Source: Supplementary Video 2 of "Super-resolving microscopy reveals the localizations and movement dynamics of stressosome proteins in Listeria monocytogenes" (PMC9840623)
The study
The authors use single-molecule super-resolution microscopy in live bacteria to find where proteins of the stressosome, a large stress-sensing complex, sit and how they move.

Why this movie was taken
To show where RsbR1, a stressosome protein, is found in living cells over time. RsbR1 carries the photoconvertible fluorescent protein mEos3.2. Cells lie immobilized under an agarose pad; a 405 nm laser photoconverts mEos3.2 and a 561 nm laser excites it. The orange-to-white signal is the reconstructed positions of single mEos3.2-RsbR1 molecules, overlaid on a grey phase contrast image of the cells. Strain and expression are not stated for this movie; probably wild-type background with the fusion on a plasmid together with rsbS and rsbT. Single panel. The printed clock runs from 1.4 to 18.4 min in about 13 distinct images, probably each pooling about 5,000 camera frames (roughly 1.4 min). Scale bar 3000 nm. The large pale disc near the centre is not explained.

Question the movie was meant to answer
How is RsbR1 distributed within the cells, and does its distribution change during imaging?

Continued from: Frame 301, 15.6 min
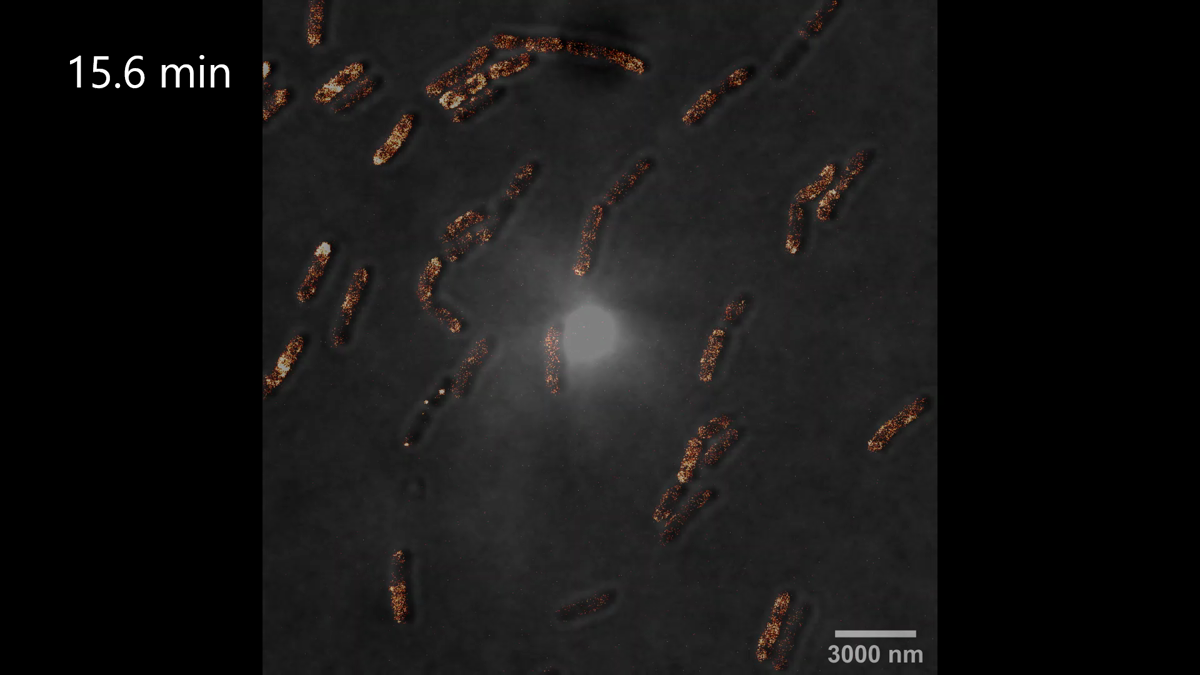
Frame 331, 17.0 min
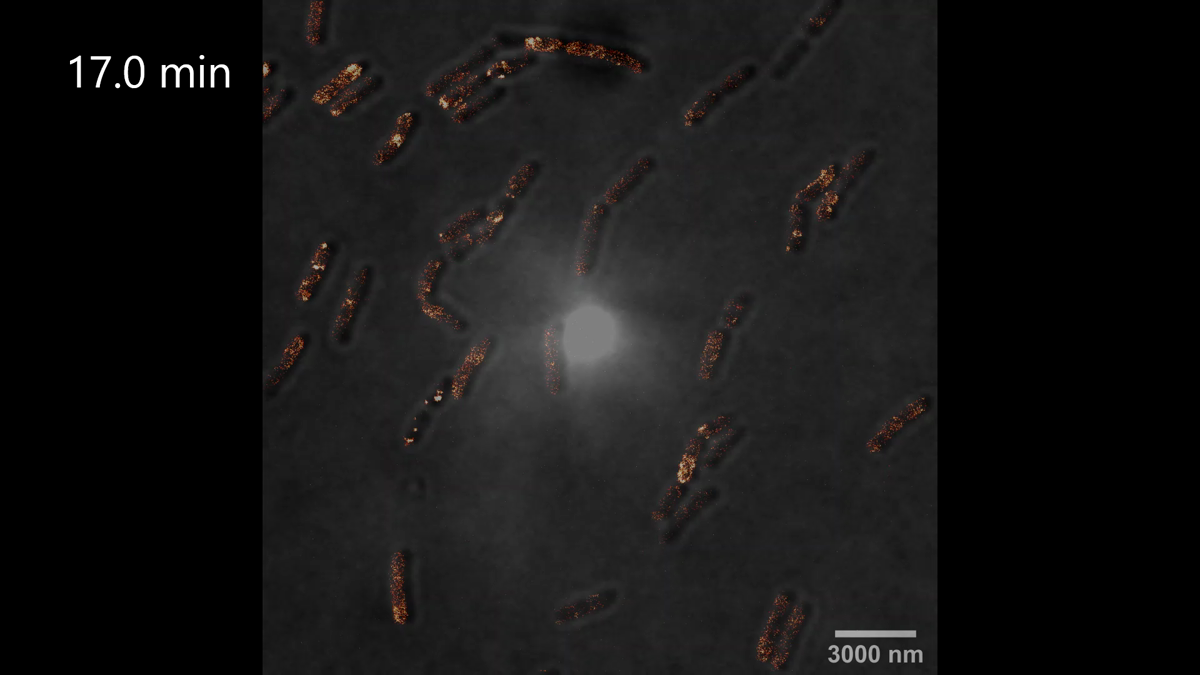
RsbR1 leaves several of its dense sites as others appear, still without a shared destination. The short left rod's polar cap gives way to a small spot at the same pole, a compact patch partway along the cell and more signal at the opposite end. In the rod below the upper-left pair, a filled body with a dense pole becomes a compact mid-cell cluster. One cap could have dispersed into several slow complexes, or its converted mEos3.2 could have bleached while other assemblies lit up.

The left-edge rod loses its dense mid-cell zone, so that assembly was visible in three consecutive images, about three to four minutes. The two loops in the upper-left cluster vanish, but new outlines appear elsewhere: the central cell of the lower-right chain carries RsbR1 around a sparse interior, and a cell of the short central chain has a partial loop. Peripheral RsbR1 thus recurs across the population while lasting only about one image in a given cell. That argues against a fixed coat being seen in full, and fits slow molecules sampled a few at a time around the nucleoid or along the membrane. The slender body still shows discrete clusters toward both ends.

Total signal is the lowest so far, perhaps from depletion of convertible mEos3.2, but the rod beside the slender one and one at lower right brighten.

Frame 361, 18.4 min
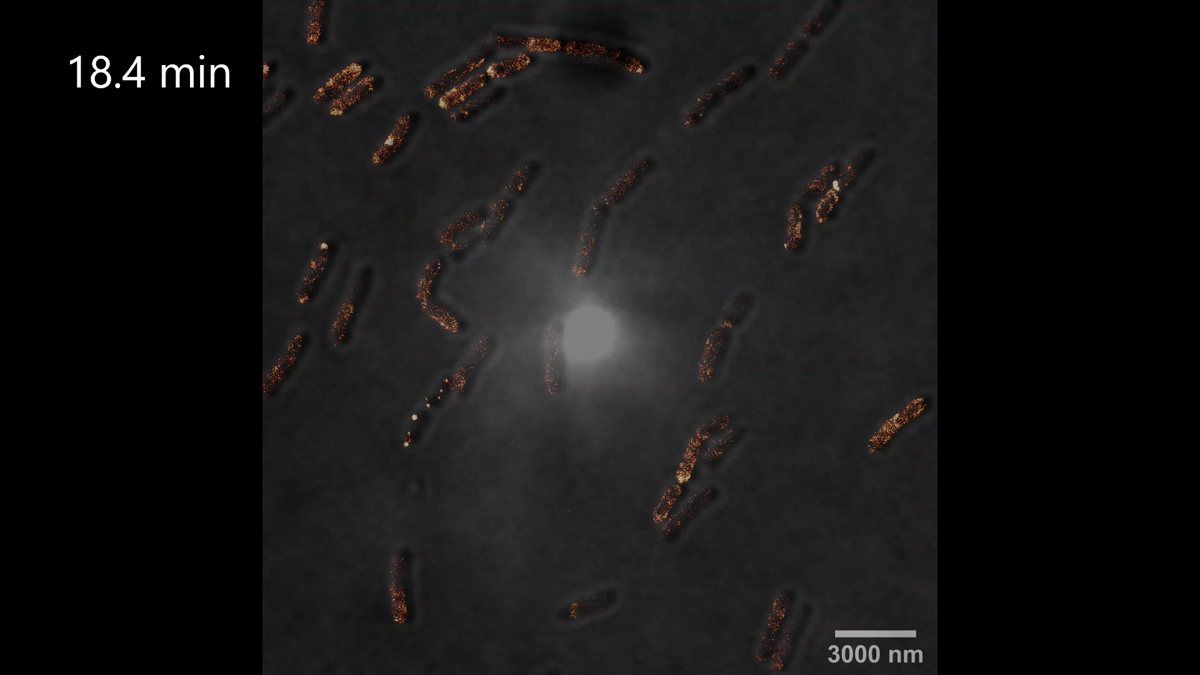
RsbR1 ends the movie still spread through most cells with compact assemblies at varying sites, so 17 minutes of imaging brings no shared relocation, although total signal is now a little over half its starting value. In the short left rod, the patch partway along the cell disappears while the spot at its recurrent pole becomes compact and dense, which fits a complex held there. The rod below the upper-left pair keeps its mid-cell cluster as its surroundings refill slightly, probably a slow complex within a mobile pool, and a compact bright focus appears in the upper-right group where two rods meet end to end. One of those rods also carries RsbR1 along its outline. The slender body still shows separate spots toward both ends, so its RsbR1 is probably confined or aggregated, an exception among these cells.

The long rod beside the short one is again labelled mainly in one half, but in the opposite half from 12.8 min: both halves contain RsbR1, either separated by a septum or sampled unevenly. Dim rods in the upper-left groups brighten, so convertible mEos3.2 is not uniformly depleted. These pooled positions cannot show whether RsbR1 is activating SigB.

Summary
RsbR1 is a stressosome component; in the accepted model, the complex holds the kinase RsbT until stress releases it to start the pathway that frees SigB. Here mEos3.2-RsbR1 occupies most of the cell body from 1.4 to 18.4 min, with denser patches that come and go. Some sites recur: the short left-hand rod has a spot or cap at the same pole in nearly every image, missing at 4.3 min and weak at 12.8 min, and the far-right rod has extra signal at one tip from 1.4 to 9.9 min. Outlines around a sparse interior appear in different single cells, clearly at 4.3, 7.1, 8.5, 15.6 and 17.0 min. One slender, pinched body keeps RsbR1 in discrete clusters throughout. Signal rises and falls almost independently in neighbouring cells. The simplest reading is a mobile RsbR1 pool plus slower complexes lingering at poles and the periphery, but each image samples newly converted molecules, so movement and sampling cannot be fully separated. No growth is evident, and the movie does not report SigB.

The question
RsbR1 is distributed through most cells, with variable foci at poles, mid-cell and elsewhere. It does not form a steady membrane outline, but pooled over the movie the straight rods carry somewhat less signal along the midline than along the flanks, where an evenly filled rod would show the reverse; nucleoid exclusion or membrane binding could cause this. Fractionation finds RsbR1 mostly cytosolic (PMC7705745). The pattern changes within single cells, yet the population shows no directed relocation: clustering within cells fluctuates without a sustained rise. In the companion movie of irradiated RsbL, the related blue-light receptor, clustering roughly doubles over 55 min as diffuse signal disappears, so the same measurement does detect such a shift. The movie therefore answers partly. It cannot show whether a given complex moved, because pooled images do not follow individual molecules and conversion, blinking and bleaching also change the pattern. Blue light at 455 nm can induce SigB-dependent genes in Listeria (PMC3019169), so the 405 nm laser might itself be a stress; without an unilluminated control, an effect before 1.4 min cannot be excluded.

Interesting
First, the slender body holds RsbR1 in a string of clusters in every image. One cluster stays within about 0.1 µm from 11.3 to 15.6 min, so confinement is well supported. The cause could be aggregation in damaged cells or immobile stressosomes. Viability staining, an RsbS co-label and single-molecule tracking would separate these.

Second, RsbR1 leans toward the cell periphery, sometimes as closed loops around a sparse interior, as in the two loops at 15.6 min. The companion RsbR1 movie shows the same flank bias, while RsbL early in its movie is densest along the midline. I am moderately confident of the bias but not of its cause. A nucleoid stain and a strain lacking Prli42 would distinguish nucleoid exclusion from membrane tethering.

Third, whole cells nearly empty and later regain signal: the rod near the bottom is labelled at 1.4 min, almost blank at 8.5 min and well labelled at 11.3 min. Some rods are labelled mainly in one half: the long left rod in opposite halves at 12.8 and 18.4 min. In the visibly pinched chain right of the pale disc, one compartment is blank at 12.8 min while its neighbour stays labelled. Probably few molecules are sampled per image, each localized repeatedly, and a septum confines them where division is complete. Fixed cells, free mEos3.2, tracking and a membrane stain would test this.

